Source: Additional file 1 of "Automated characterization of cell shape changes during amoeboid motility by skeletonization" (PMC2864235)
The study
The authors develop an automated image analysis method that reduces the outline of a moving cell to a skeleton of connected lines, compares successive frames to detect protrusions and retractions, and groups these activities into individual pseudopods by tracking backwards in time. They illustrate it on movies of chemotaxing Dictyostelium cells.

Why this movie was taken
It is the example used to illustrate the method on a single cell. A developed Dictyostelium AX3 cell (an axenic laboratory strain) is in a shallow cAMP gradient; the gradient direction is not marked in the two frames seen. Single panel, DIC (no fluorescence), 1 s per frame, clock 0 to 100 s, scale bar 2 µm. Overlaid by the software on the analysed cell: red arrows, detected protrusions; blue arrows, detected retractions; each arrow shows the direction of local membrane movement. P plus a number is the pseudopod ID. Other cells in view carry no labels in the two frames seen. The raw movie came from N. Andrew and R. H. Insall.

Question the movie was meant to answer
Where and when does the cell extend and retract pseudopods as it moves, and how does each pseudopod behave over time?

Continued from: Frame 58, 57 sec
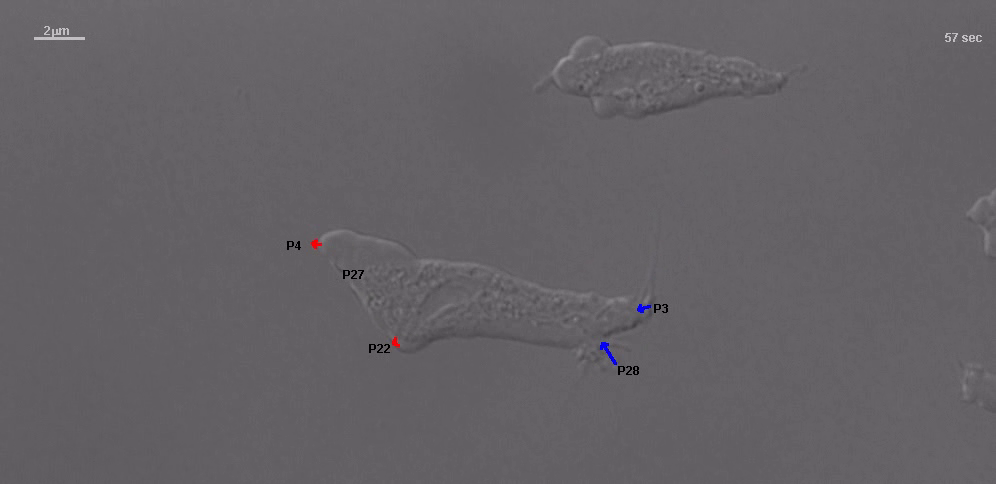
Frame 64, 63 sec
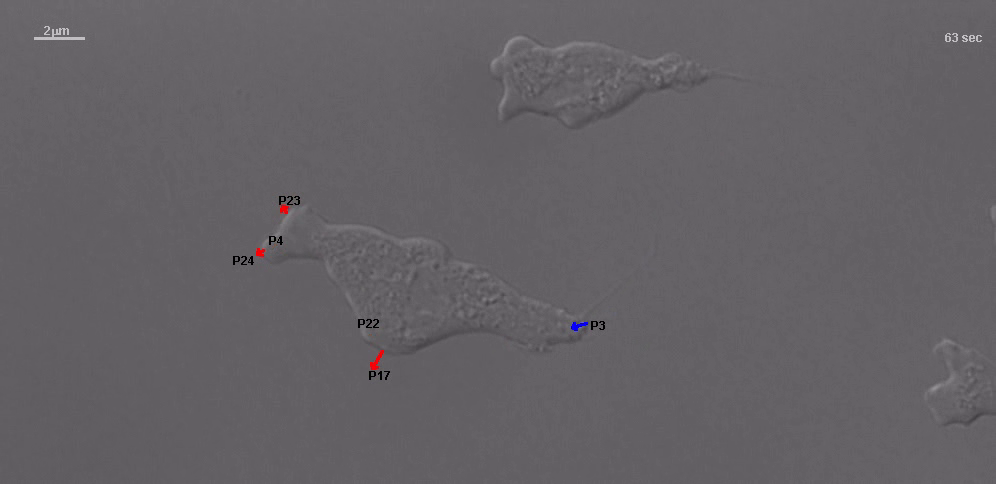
The cell now has P4 as its sole leader, but P4 is splitting at its tip. It narrowed into a clear column, advanced steadily by about 2.2 µm, then widened into a head by 62 s. By 63 s two corners, P23 and P24, stood at the ends of a straighter edge. Granules followed but left a clear cap about 2 µm deep, as expected if dense actin still fills P4. P22 and P17 inched outward as a broad, granule-filled shoulder, so they remain weak rivals.

Two smooth, rounded bulges rose within a second at 58 s, one behind P4 and the other, P26, beside the rear tuft. Both suggest blebs. P26 retracted from 60 s, while the other persisted and flattened, probably as cortex reformed.

P3 withdrew about 2.4 µm, leaving a retraction fibre. The tuft was gathered into the rear, so it was not lost as I implied.

The third cell's clear knob extended by 60 s, then broadened and filled with granules as corners formed ahead.

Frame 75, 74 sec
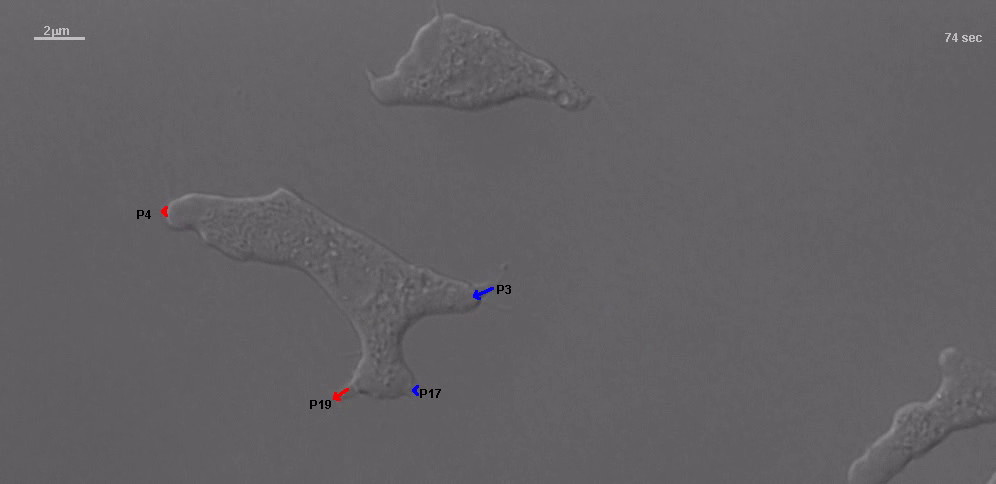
The cell is again running two fronts: P4 leads, while the P17 region has become a true side pseudopod, so I was wrong to dismiss it as a weak rival. P17 burst from the granular shoulder as a clear lobe, gaining about 1.4 µm by 65 s, then nearly stalled. A second small lobe, P21, rose beside it at 67 to 68 s but drew back by 69 s, leaving fine spikes, possibly filopodia or retraction fibres. Granules had advanced well into its narrowing neck by 70 s, so cytoplasm followed within about 5 s of the burst. Its end then spread sideways as P19 advanced and P17 retracted, suggesting that actin assembly moved to the other corner.

P4's two-cornered head crinkled, then grew a narrow tip by 67 s that widened into a smooth finger by 70 s. The split did not last: P4 gained nearly 4 µm, leaving P23's side as a shoulder while granules followed.

P3 withdrew about 4.5 µm, supplying cytoplasm to both fronts, probably through myosin II contraction and adhesion release.

The third cell advanced nearly 5 µm, its rear keeping pace.

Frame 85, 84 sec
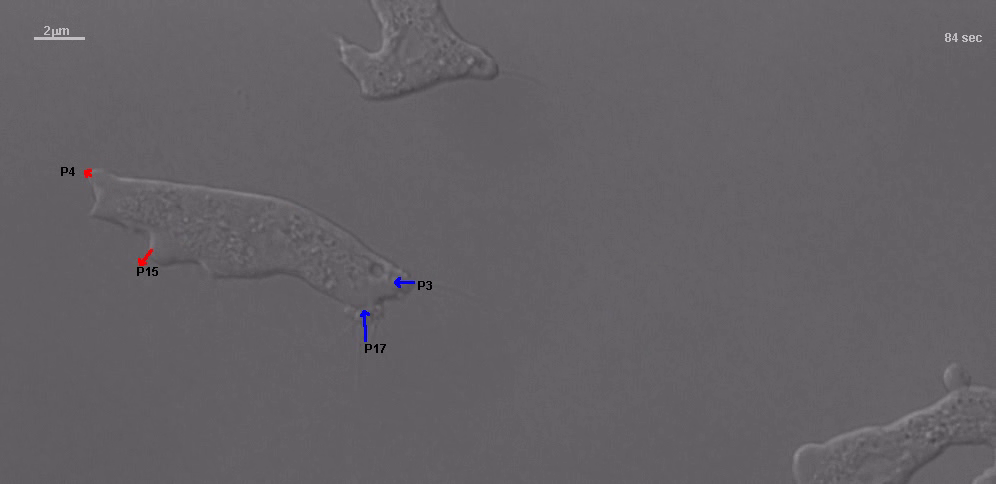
The cell has ended its two-front state: the P17/P19 pseudopod collapsed and P4 now leads a single, nearly straight body. The losing pseudopod held its length until about 79 s, with P19's growth fading by 77 s, so the shift to P19 that I suggested did not last. The arm first narrowed at its end, then withdrew almost 3 µm in five seconds, leaving fine retraction fibres and small beads. Lost actin assembly followed by myosin II contraction and adhesion release would fit that order. Meanwhile P3 pulled in more steadily, by about 3 µm, so the two arms merged into one blunt rear.

P4 gained about 3.4 µm. Its clear tip squared off by 82 s and was concave between two corners by 84 s, perhaps another split. Behind it, P15 grew from 79 s into a smooth side lobe, whereas P20 only flickered.

A round vacuole became clear near P3 from about 80 s, probably the contractile vacuole refilling.

The third cell's front also became deeply notched as its rear advanced nearly 4 µm.

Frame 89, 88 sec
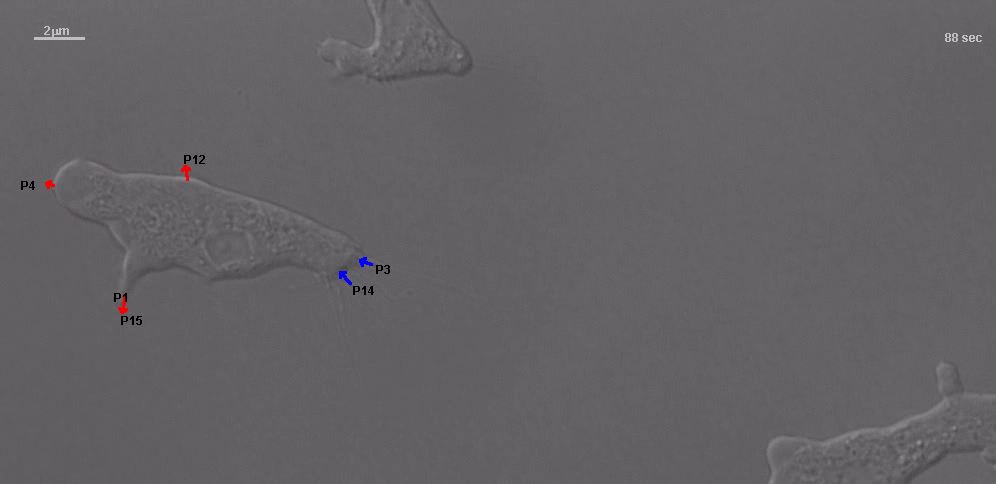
The cell has closed the notch at its front, so P4's split did not last, and it now moves on one rounded lobe with a narrow side branch. One P4 corner first grew into a narrow spike by 86 s, leaving the edge deeply concave. A smooth bulge, P16, then filled that hollow within about a second and merged with P4 into a clear, rounded head by 88 s. Such fast rounding suggests a bleb, which in other work on these cells often starts where membrane is concave (PMC5532237), but rapid actin assembly is possible. P4 gained about 1.5 µm overall.

P15 lengthened but tapered from a broad lobe into a thin, granule-free point, so it carries little cytoplasm. The spike near P20 also shrank.

The rear pulled in about 2 µm, absorbing P17's remnant and leaving retraction fibres. Its vacuole shrank at 86 s and was gone at 87 s, again fitting contractile-vacuole discharge. A smooth oval, probably the nucleus, became sharper mid-body, perhaps through focus.

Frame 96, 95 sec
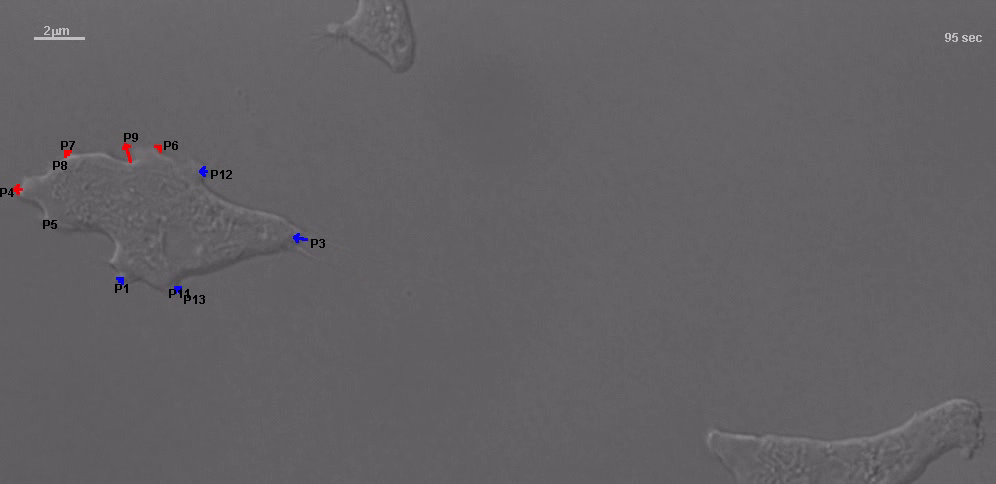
The cell keeps P4 as its leader while giving up P15 and opening a new clear zone on the opposite flank. P15 pulled back to its base by 90 s, leaving a fine strand; part of that jump is probably the tracker dropping its thin tip. Granules filled the rounded P4 head by 92 s, so it became part of the body, and a narrow tip then carried P4 forward by about 1.3 µm in all.

P12 shot out as a clear spike by 89 s, then stalled and began to sink. From 94 s, P6 and then P9 advanced beside it as a smooth, granule-free margin, suggesting actin assembly spreading along the flank from P12 towards the front. Near P1, a rounded bulge rose by 92 s and flattened by 95 s, as a bleb would.

The rear withdrew about 2.7 µm, probably by myosin II contraction; P3's "protrusion" at 92 s looks like fibre detection.

The third cell let the branch that pointed along the shared direction shrivel to a tuft while its body moved out of view along another branch, so a branch facing the common way can still lose. A further neighbour's flank knob also shrank as it advanced.

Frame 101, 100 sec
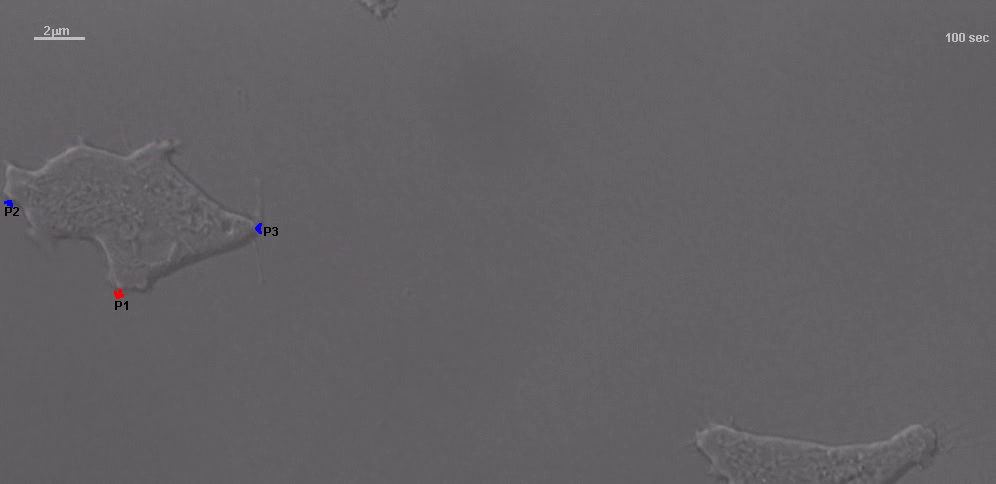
The cell is reopening competition around its front as it shortens from behind. P4's narrow tip gained only about 0.5 µm and was marked as retracting at 97 s, then broadened from 98 s into a blunt, two-cornered edge with P2. P2 was already pulling back slightly at 100 s, so this may be another temporary split. P7, on the shoulder behind P4, also rose to a small point by 97 s and was pulling back from 98 s.

My suggestion that actin assembly was spreading along the flank towards the front does not hold up: P9 reversed by 97 s and its edge hollowed, while P6 paused, then drew out into a small, clear projection angled backwards. P1 also revived from 98 s, extending about 0.6 µm as a narrow lobe, so growth can restart where a bulge had flattened.

The rear withdrew about 1.5 µm, mostly before 99 s, leaving fine strands, probably retraction fibres. A small round vacuole came into view near P3 at 100 s, fitting contractile-vacuole refilling after the loss at 87 s, though one clear frame is thin evidence.

One neighbour is leaving the field. The other's rear advanced nearly 2 µm, but its visible leading corner moved little. The analysed cell ends with several possible branches and no clear successor to P4.

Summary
A Dictyostelium cell crawls by extending clear, granule-free pseudopods, letting cytoplasm follow into the winner, and pulling in the rest. In other work, Arp2/3-built actin drives extension and myosin II drives retraction; neither is labelled here. The cell travelled roughly 30 µm in 100 s by repeated branching and choice.

At 0 s it was stretched into two arms; the P32 arm collapsed by 13 s and became rear. The P33 and P46/P37/P3 fronts then competed until the second began to collapse between 28 and 35 s. P27 branched from P33's front, led from about 41 s, and P33's end was withdrawn by 57 s. P4 arose on P27 by 55 s and led for most of the remaining time, while side pseudopod P17/P19 grew from 63 s and collapsed between 79 and 84 s. By 100 s P4 had broadened and stalled, with P1 growing and no clear successor. Other cells moved broadly the same way, fitting a shared gradient without proving it.

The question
The movie answers this partly: clearly for large pseudopods, poorly for small ones. New leaders mostly branched from existing fronts (P27 by 35 s, P4 by 55 s), as most pseudopods do in other work (PMC3096608), whereas P17 arose from a flank. Leaders grew in bursts, pausing and widening, and many tip splits merged within seconds. Losers stalled, then withdrew, and a former front could become rear: P3 extends at 27 s, retracts at 47 s and is still rear at 63 and 100 s. P32, marked as extending at 0 s, was retracting by 2 s and may have been a tail already. Small bumps flickered, some rear "protrusions" were probably retraction fibres entering the outline, and one ID can cover two growth sites, as when P27 moved to a new flank site at 34 s. Without a marked gradient, steering cannot be judged, and one cell cannot establish rules.

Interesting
First, losing pseudopods may fail in two steps. P17/P19 held its length until about 79 s, then lost almost 3 µm in five seconds, as if growth stopped before contraction or adhesion release. I am moderately sure of the order, but not the cause. In the paper's movie of GFP-myosin II and mCherry-dynacortin, myosin II is relatively enriched at the rear throughout, and one losing side branch turned myosin-rich at its tip as it withdrew, which fits but is a single case at 10 s intervals. Faster imaging of both proteins, and repeating this in myosin II-null cells, would test it.

Second, some rounded bulges appeared within about a second (58 s; P16 filling a concave edge at 87 s) and may be blebs mixed with actin-driven pseudopods, since blebs in these cells favour concave membrane (PMC5532237). Confidence is low to moderate. Membrane and actin markers should show membrane leaving an actin scar behind if they are blebs.

Third, a rear vacuole vanished at about 34, 49 and 87 s and reappeared between, sometimes shrinking first, which suggests contractile-vacuole discharge. In other work this organelle gathers at the rear of migrating cells and may release cAMP there (PMC9344532). I am fairly confident, although focus could contribute. Dajumin-GFP with z-stacks would identify it, and changing osmolarity should alter its cycle; whether discharge affects rear retraction is unknown.

